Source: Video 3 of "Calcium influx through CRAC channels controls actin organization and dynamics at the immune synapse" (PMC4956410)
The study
The authors let human Jurkat T cells settle and spread on coverslips coated with anti-CD3 antibody, which stimulates the T cell receptor and produces a contact resembling an immune synapse. They film the contact to study the actin cytoskeleton, the endoplasmic reticulum (ER) and calcium channels there.

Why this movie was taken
It is part of the basic description of the ER and actin at the synapse. One live Jurkat cell expresses GFP-actin and ER-mCh (mCherry anchored to the ER membrane). Left panel: actin, grey. Middle: ER, grey. Right: merge, actin red and ER green. TIRF microscopy shows only the part of the cell within about 200 nm of the coverslip, so structures can leave view by moving upward. The paper calls the actin-dense outer zone the lamellipod, the next zone inward the lamella, and the actin-sparse centre the actin-depleted zone (ADZ). No calcium change or drug is mentioned for this movie. Images every 5 s, played at 35x; 60 frames, no printed clock. Scale bar 5 µm.

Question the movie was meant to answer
How are the ER and actin arranged at the synapse, how does each change over time, and is there any relation between their movements?

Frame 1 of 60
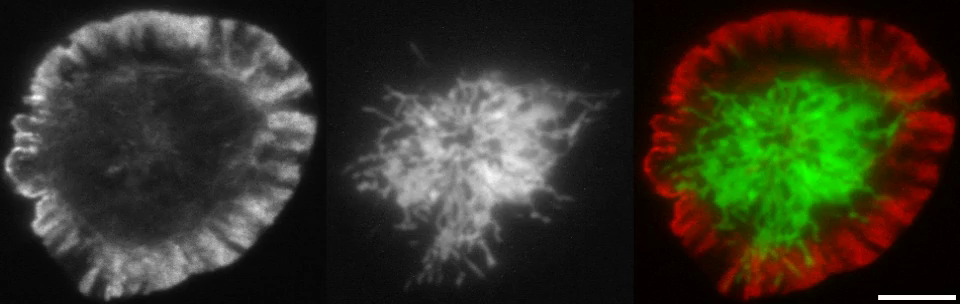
This Jurkat T cell has spread fully on anti-CD3, and its contact has already sorted into an outer actin machine and a central ER domain. Receptor triggering is known to drive Arp2/3-dependent actin assembly at the membrane edge. The new network flows inward, is reorganised by myosin II into arcs in the lamella, and disassembles toward the centre. GFP-actin fits that layout: a dense lamellipod rings a contact roughly 20 µm wide, faint strands parallel to its inner border are probably lamellar arcs, and the ADZ is dim. Radial gaps split the lamellipod into ruffle-like segments, where actin is sparse or the membrane has lifted out of the TIRF field.

ER-mCh fills the ADZ as a dense mat, with tubules radiating from it. Such tubules normally extend along microtubules, and cortical ER can supply the STIM1 that opens Orai1 calcium channels. Many tubules stop short of the lamellipod, but a broad bundle enters it on one side, a few thin tubules nearly reach the cell edge on another flank, and one faint ER segment lies outside the mat at the pole opposite the bundle. Dense actin is therefore not an absolute barrier. Inward flow might hold the ER back, or the lamellipod may simply be too thin or lack microtubule tracks. One frame shows arrangement only; the movie will test whether the ER moves as the actin changes.

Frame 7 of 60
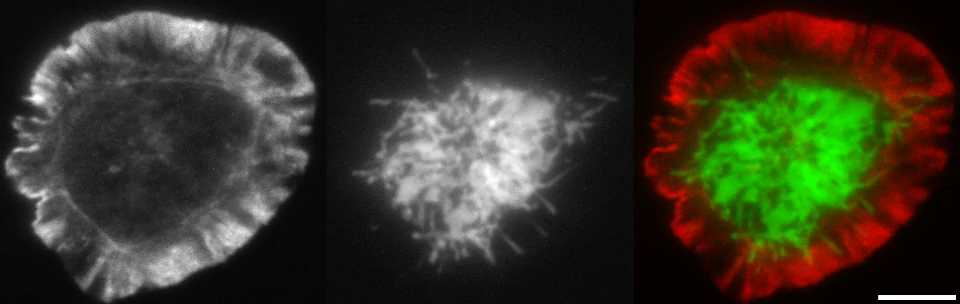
The lamellipod streams inward and feeds the lamella, while the outermost ER pulls back toward the ADZ. GFP-actin ribs and gaps travel from the nearly stationary cell edge at about 0.04 µm/s and slow to about 0.015 µm/s in the inner lamella. In other Jurkat cells, on lipid bilayers, actin flow averages about 0.09 µm/s and also slows toward the centre (PMC2912367). At the lamellipod's inner border, strands sharpen into a thin arc that nearly encircles the ADZ, probably as myosin II bundles the arriving filaments. On one flank an actin-poor patch opens near the edge and moves inward while a dense band forms outside it, as assembly at the edge would produce.

The tips of the broad ER bundle shorten by roughly 0.8–1.4 µm, at 0.03–0.05 µm/s, while its thick base stays put and the mat becomes rounder. That pace is close to the lamellipod's flow, so flow may be sweeping the tubules inward; retraction along microtubules or lifting out of TIRF could look the same. The exclusion is incomplete: thin tubules still cross the arc, and on one flank several persist among the actin ribs, perhaps held on microtubules.

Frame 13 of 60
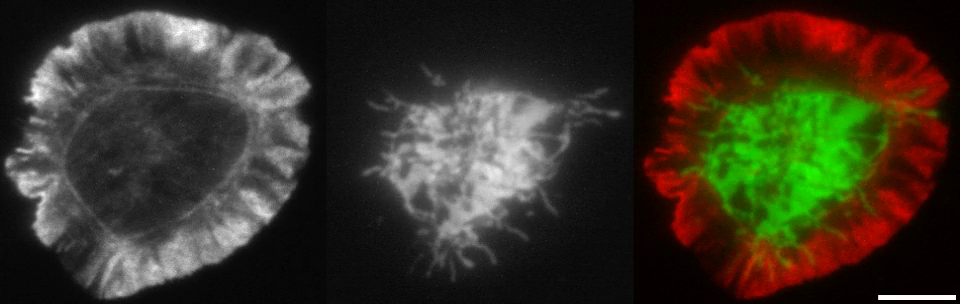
The lamella is closing into a single actin cable that now forms the ADZ border, and the ER is fitting itself to it. The GFP-actin arc becomes smoother and nearly continuous, and creeps inward by only about 0.3–0.5 µm in 30 s, consistent with myosin II tension, although myosin is not imaged. That creep is slower than the earlier ER withdrawal, which the faster flow of the lamellipod matched better. The withdrawal does not last: the bundle's tubules grow back out by about 0.6 µm within 15 s, so extension is competing with flow.

On one flank the ER mat thins and a tubule bows along the arc's inner face, staying there for at least 15 s. This suggests that the arc holds back or sweeps ER, though the thinned mat may have lifted out of TIRF. Just beside it, several tubules pass through the arc along a cleft between lamellipod segments, one almost to the cell edge, and others cross at the opposite pole. Microtubules may guide them through this leaky barrier. The actin-poor patch nearby moves inward and fills in while new ribs form behind it, showing continual renewal of the lamellipod from its edge.

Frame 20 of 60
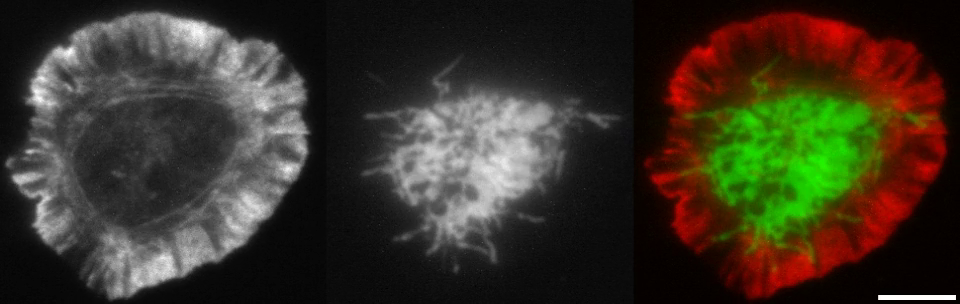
The lamella is now adding actin arcs as its inner border contracts, and the ER mat compacts with it. At one pole, the single GFP-actin cable I described earlier gives way to several roughly parallel strands. Actin streaks can be followed from the lamellipod, where they move at about 0.05 µm/s, into the lamella, where they slow to about 0.016 µm/s; the new arcs are therefore probably delivered by this flow and bundled by myosin II where it slows. The ADZ border moves inward by roughly 0.5 µm in 35 s, while the outer edge holds nearly still, so the lamella widens at the ADZ's expense.

The ER tubule lying against the arc shifts inward with it, and the gap between tubule and mat narrows. This coupling strengthens the case for arcs sweeping ER, although mat ER re-entering the TIRF field could also fill the gap.

At the same pole, an ER segment that had lain apart from the mat becomes joined to it by a short link, then sends out a new limb that lengthens by more than 1 µm, obliquely outward across the arcs. Another tubule persists in the lamellipod cleft. Microtubule-based extension or anchoring probably opposes the actin there, so the arcs confine the bulk ER more than single tubules.

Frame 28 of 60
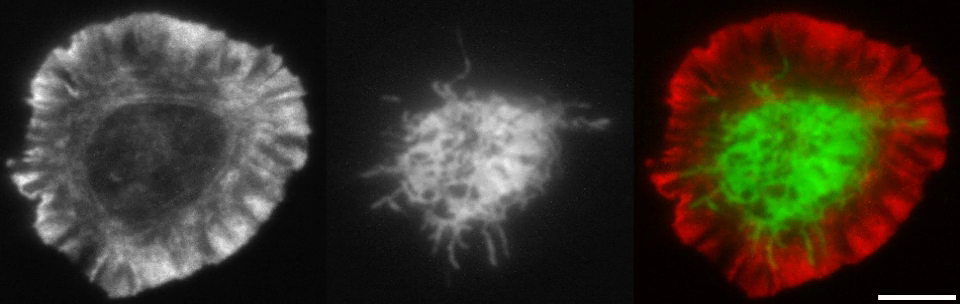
The lamella keeps constricting the ADZ, and the bulk ER retreats with it while individual tubules stay out. The actin-poor centre narrows from roughly 10.5 to 9 µm across in 40 s, its border creeping at about 0.02 µm/s while the outer edge holds, so the lamella widens again. The parallel arcs at one pole crowd inward and become less distinct, probably as myosin II merges or disassembles them. There the border advances further than the ER rim, closing the gap between them; elsewhere the mat rounds up at a similar pace, which favours sweeping, although shared timing does not prove a push.

At the opposite pole, the mat withdraws but leaves straighter, more radial tubules crossing the lamella. One keeps its tip within about 0.2 µm of the same place, about 1 µm from the cell edge, although actin in that sector flows past at roughly 0.06 µm/s. Its tip is probably held on a microtubule, or regrows as fast as flow removes it. The kinked tubule lengthens another 1.5–2 µm, deep into the lamellipod, while its elbow drifts inward at about 0.02 µm/s, the pace of the surrounding lamella. Flow is probably carrying and bending the tubule's body while its tip grows outward.

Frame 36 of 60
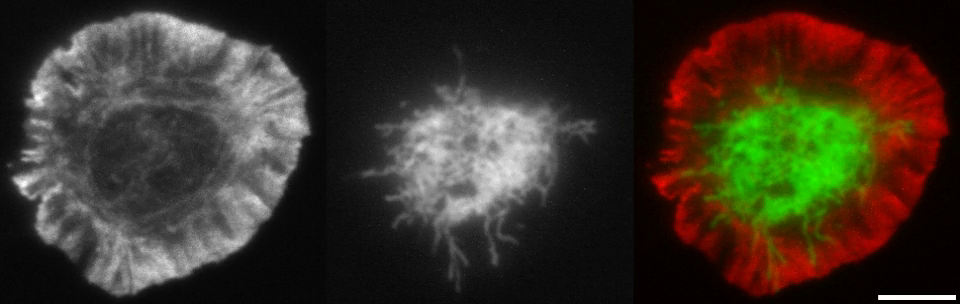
The lamella keeps tightening around the ADZ, but single ER tubules now behave independently of it and of one another. The actin-poor centre loses roughly another 0.5–1 µm of width in 40 s while the outer edge stays put. At the pole where arcs had crowded together, separate GFP-actin strands reappear with sparser gaps between them, so bundling there is probably continually renewed by the steady inflow. Most of the ER mat stays within the shrinking border, but its rim now overlaps the inner arcs in places, so the arcs are not a sealed wall.

The long kinked tubule reverses. Its elbow keeps drifting inward at about 0.02 µm/s, with the lamella, and straightens, but its tip withdraws about 1.2 µm within some 10 s. That is over twice as fast as the lamellipod flows, so flow alone cannot explain it; retraction along a shrinking microtubule, lost anchorage or lifting out of TIRF is likelier. Meanwhile, a tubule at the opposite pole grows at least 1 µm outward, apparently along an actin-poor cleft, and others extend and withdraw. Such asynchronous behaviour fits individual microtubule tracks, though these are unlabelled. Lamellipod ribs and clefts also rearrange within tens of seconds, so openings for tubules are probably temporary.

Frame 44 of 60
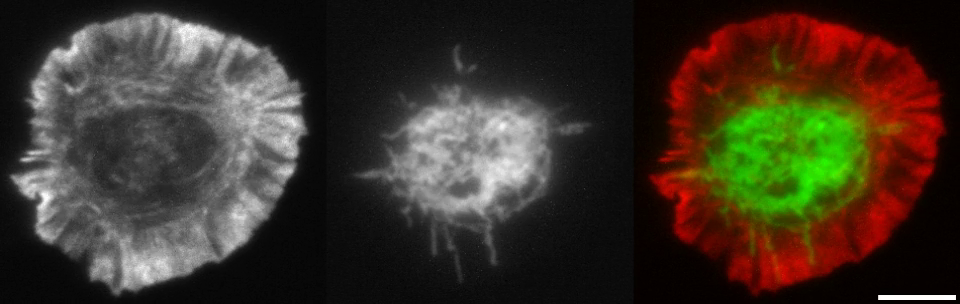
The lamella adds and contracts arcs on the flank opposite the crowded pole, and the ER there splits into two populations. Several GFP-actin strands now line that border, and the inner ones creep toward the ADZ, narrowing it by roughly 0.5–1 µm in this direction while the cell edge holds. ER tubules that had wandered outward here come to lie along the mat's rim, parallel to the arcs, as sweeping predicts. Beside them, radial tubules become straighter and some keep their tips far out in the lamellipod, probably held on microtubules.

At the crowded pole, one tubule first grows outward by about 1 µm in 15 s, while its middle part fades and a short branch appears beside it. The distal piece then looks isolated, and its base drifts inward by about 0.5 µm in 25 s, roughly 0.02 µm/s, the pace of actin in the lamella. Flow is probably carrying it. Faint signal may remain in the gap, so the link has probably thinned or lifted over the arcs rather than broken, although severing is possible. The arcs may therefore displace ER upward as well as inward, so some apparent withdrawal need not be true retraction.

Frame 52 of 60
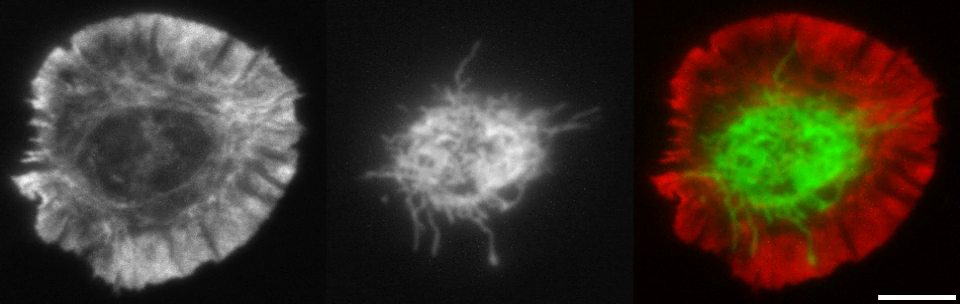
The lamella keeps tightening, narrowing the ADZ by roughly another 0.5 µm in 40 s, and a thin, smooth GFP-actin arc again rims much of it. The ER mat shrinks too, but less: on two sides the arc has moved inside its rim, leaving ER loops on the arc's outer side. The arcs therefore seem to slip past the mat's margin, perhaps beneath it, rather than push all of it.

At the crowded pole, the isolated ER piece drifts inward at about 0.03 µm/s, again close to lamellar flow, until it meets the mat and forms one continuous tubule across the arcs, while its tip regrows outward. A lifted link that returned to the TIRF field, or contact and fusion, could each explain the join.

On one flank, tubules lengthen by roughly 1 µm through dense actin, roughly parallel to nearby actin strands, to within 1–2 µm of the cell edge. On the flank where arcs had multiplied, the longest tubule loses its inner part, and its distal remnant moves inward at about lamellipod speed before vanishing. A neighbour keeps its tip in place while its inner part bends. Inward-moving actin probably carries ER that is free and buckles a tubule pinned distally, perhaps on a microtubule.

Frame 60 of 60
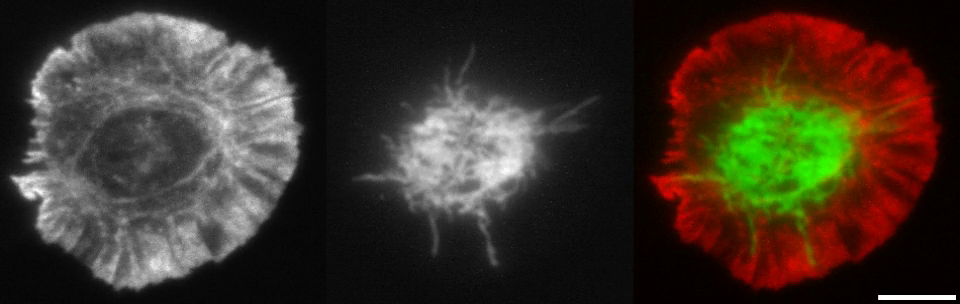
The lamella ends the movie by gathering its actin into a sharper cable, while the ER mat compacts but is not fully enclosed by it. On one flank, a diffuse band of GFP-actin condenses within about 15 s into a smooth inner arc, joined to outer strands at a bright node, probably as myosin II bundles and tensions the filaments. The arc then creeps inward by only about 0.4 µm. ER loops on its outer side, roughly 0.5–1 µm beyond it, also draw in, so arc and bulk ER still move together although the arc lies inside the ER's rim. Flow of the whole lamella could carry both.

Single tubules still act independently. One disappears within about 15 s, while its neighbour keeps its tip deep in the lamellipod; another briefly forks, bends sideways, then straightens. Paired tubules persist in a radially striped sector of lamellipod, perhaps along clefts or microtubules.

Over these five minutes, lamellipod actin streams inward at about 0.05 µm/s and slows into arcs at about 0.015 µm/s, and loose ER tubules drift inward at similar rates while others extend or hold against the flow. Transport by actin flow, opposed by microtubule-based extension and anchorage, is the likeliest explanation, but this movie tests neither force directly.

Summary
The T cell receptor contact sustains a peripheral actin machine around an ER-rich centre. GFP-actin streams inward throughout, at about 0.05 µm/s in the lamellipod, slowing to about 0.015 µm/s where it gathers into lamellar arcs, probably by myosin II, which is not imaged. At 0 s the spread cell has a ribbed lamellipod, while ER-mCh fills the ADZ and sends a broad bundle outward. The bundle's tips shorten by 30 s and grow back by 45 s, and by 60 s a nearly continuous arc encloses an ADZ about 12 µm wide. Between 95 and 215 s, arcs multiply, merge and reappear as the ADZ shrinks, and the ER mat rounds up. By 295 s a sharp arc surrounds an ADZ about 8 µm wide, whereas the cell edge has drawn in by only about 0.4 µm on average. The mat shrinks less than the ADZ, so its rim ends outside the innermost arc in places. Single tubules keep extending, drifting inward and crossing dense actin, probably along unlabelled microtubules.

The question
The movie answers it partly. Arrangement is clear: a dense lamellipod, a lamella with arcs, and an ADZ holding most of the ER, with scattered tubules beyond. The changes are also clear: continuous inward actin flow, a lamella that widens inward, and an ER mat that compacts by about a third. Their movements are related: the ADZ border and bulk ER move inward together, and loose ER (the elbow of the kinked tubule in frames 23–35, a distal piece in frames 39–52) drifts at 0.02–0.03 µm/s, like the lamellar actin around it. Flow does not govern all ER: tubules grow against it (frames 20–28 and 36–39), one tip withdraws faster than flow (frames 31–33), and another stays fixed. Other movies of this study fit both influences: restoring calcium organises the actin into arcs while peripheral ER gathers inward (Video 9), and an EB1-marked microtubule end accompanies an extending ER tubule (Video 4). One unperturbed cell cannot establish cause.

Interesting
First, one tubule tip stays within about 0.3 µm of one spot, about 1 µm from the cell edge, from frame 6 to frame 60, while actin streams past it at about 0.06 µm/s and its base retreats. It may be anchored to a stable microtubule or the membrane. I am confident of the parking, less of the cause. Label microtubules and EB1, then depolymerise microtubules.

Second, distal ER pieces look detached at frames 1–13, 39–46 and 48–50; the first two rejoin the mat, and arcs end up inside the mat's rim. Arcs may slip beneath ER and lift it off the membrane, which could locally separate STIM1 from Orai1. Lifting is plausible but unproven, and the calcium consequence is a guess. Test with 3D super-resolution or combined TIRF and lattice light-sheet imaging, with STIM1 labelled.

Third, faint GFP-actin clusters persist inside the ADZ from frame 1 to frame 60, so it is not actin-free. They could be receptor-associated foci or actin on vesicles; thicker cytoplasm or closer membrane could also brighten them. I am confident of the signal, not its identity. Co-image receptors, WASP and endosomes with a membrane marker, and inhibit Arp2/3.

